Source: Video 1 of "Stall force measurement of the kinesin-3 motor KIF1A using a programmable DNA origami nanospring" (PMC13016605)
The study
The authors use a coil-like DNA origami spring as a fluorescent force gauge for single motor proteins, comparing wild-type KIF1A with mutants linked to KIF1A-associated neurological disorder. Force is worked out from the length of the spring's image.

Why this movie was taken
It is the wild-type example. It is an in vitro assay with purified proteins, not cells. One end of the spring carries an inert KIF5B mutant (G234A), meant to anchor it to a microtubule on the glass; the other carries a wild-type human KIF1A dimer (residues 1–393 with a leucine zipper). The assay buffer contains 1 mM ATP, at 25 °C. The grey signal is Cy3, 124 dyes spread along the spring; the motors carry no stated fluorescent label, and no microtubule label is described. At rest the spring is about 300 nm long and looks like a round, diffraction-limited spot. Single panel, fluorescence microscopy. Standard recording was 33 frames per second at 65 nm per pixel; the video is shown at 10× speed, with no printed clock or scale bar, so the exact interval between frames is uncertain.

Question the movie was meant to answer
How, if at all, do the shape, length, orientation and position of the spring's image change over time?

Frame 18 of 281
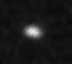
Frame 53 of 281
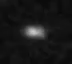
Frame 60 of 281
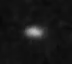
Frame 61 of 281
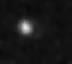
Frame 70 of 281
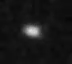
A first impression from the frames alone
Six separate pulls stop at nearly the same extension and place. Seen: the oval returns to nearly the same centre, length and rear position in each full hold (e.g. frames 25-60, 73-82, 137-159, 168-174, 270-272), without creeping further. A force balance between KIF1A and the spring would do this, making the plateau a stall readout. Because the rear is also fixed, the front stops at the same absolute point on the track. A microtubule end, a lattice defect, a stuck protein or a stiffening limit of the spring would therefore look identical. The recurrence is firm; its cause is inference.

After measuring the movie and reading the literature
Four of six pulls stop at similar length
One KIF1A motor stretches its DNA spring repeatedly, and in four of six pulls the spring settles at a similar length, which the paper already plots as the motor stalling; one of those four first paused short, and the other two were brief or never settled.

The tests that would separate a stalled motor from a blocked one, namely a labelled microtubule end, a different spring or a moved anchor, are not in this movie. What follows is one molecule.

KIF1A walks along a microtubule while tied by a DNA spring to an inert motor. If it stops because the spring pulls as hard as the motor can, it should stop at the same stretch each time. The first reader saw six such stops at one extension and place.

I count four of six. Their mean lengths are 14.45, 14.40, 14.07 (late part of hold 3) and 14.30 pixels, and the rear end stays put. The confidence intervals allow differences of up to about 0.9 pixel, roughly 33 nm, so on this steep spring the forces could still differ about 1.7-fold. Hold 3 first waited about 3 s some 2 pixels short, then moved on (p=0.0004). Hold 5 lasts three displayed frames and ends shorter. Hold 6 paused low and was still lengthening at release.

Same place adds nothing independent, because a fixed anchor and equal length give equal front position. The first reader is right that this movie cannot tell stall from obstacle. The front jitters no more, measurably, than the anchored rear, and tests for a wall were weak.

The paper's comparisons favour force balance. With the same spring design, P305L stops at 375 nm and wild type at 562 nm, and in Video 2 the mutant stretches little. A limit in the spring would stop all motors alike, and the calibration extends well beyond these lengths. Obstacles should not sort by genotype. Other evidence pulls the other way: wild-type molecules differ in mean stopping length, P305L histograms have two peaks, and a three-bead trap saw no long KIF1A plateaus. I put stall at about 0.8. The cause remains inference.

The finding is in print. Fig 3a evidently plots this recording: event times, the short start of hold 3 and the low pause in hold 6 match. The authors call the halts stalls and say they repeat. Myosin VI on a nanospring (PMC5159853) and three kinesins on DNA tethers (PMC13384492) behave similarly. What remains is a caution: one molecule's plateau does not by itself prove a stall, and the low pause counted as stall in hold 6 lies far below the final length.

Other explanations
1. Obstacle, lattice defect or microtubule end at the front position (about 0.12). For: front fixed to within error in holds 1, 2 and 4; jitter gives no sign of stall; different molecules stop at different lengths; no obstacle control found in the material read. Against: hold 3 late stops ~20 nm short of hold 1 (p=0.01 unadjusted); a 3-frame front excursion 1.29 px beyond its own mean in hold 3 late (p=0.035, one of 12 such tests, so weak; hold 1 p=0.15); pauses at shorter lengths in holds 3 and 6 are passed; plotted average trace reaches ~590 nm above a ~540 nm plateau (by eye); stopping length sorts by genotype. A different obstacle for each pause is not excluded.
2. Spring stiffening limit (about 0.05 as main cause). For: force rises exponentially, squeezing lengths together. Against: calibration reaches ~680 nm and ~40 pN; WT events reach ~650 nm; mutants stop sooner. It narrows the spread rather than setting the stop.
3. Fitting or display artefact (about 0.02). Two fitting methods in the paper and both of mine show the same trace; rods of known length give accurate order (Fig 2).
4. More than one motor or a second inert attachment: not testable here.

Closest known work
Nearest: PMC13016605 (source; opened), same recording plotted and read as stall. Left over: absolute end positions and the statement that this one trace does not exclude an obstacle, a caution rather than a finding.
PMC5159853 (passages opened): myosin VI on a nanospring stretched to ~800 nm, stalled, detached, repeatedly. Same behaviour, different motor and track.
PMC13384492 (passages opened): kinesin-1, -2, -3 on DNA tethers; ramps, stall plateaus, re-engagement; ~20% of tethers stalled repeatedly at a shorter length, attributed to the tether; gives an argument that neravidin-type attachments (neutravidin) were not roadblocks.
PMC9926277 (passages opened): KIF1A three-bead trap, no plateaus >0.2 s; differs.
PMC7844421 (passages opened): KIF1A(1-393), ~3 pN stalls, clusters of repeated pulls.
PMC13686615 (opened): correction of the source.

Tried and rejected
Front versus rear jitter as a wall test: confidence intervals span zero in all holds tested. Running-mean excursions and skew as a wall test: front skew 0.06 and 0.29, no one-sided pile-up; only one of 12 permutation tests below 0.05. Rear shifts between holds as a natural moved-anchor test: rear and front means correlate (r=0.97, n=6) but only because of brief hold 5 and rising hold 6. Drift: none in hold 1; the trend in hold 3 is the early pause. Literature searches for KIF1A stopping at obstacles or ends gave nothing closer.

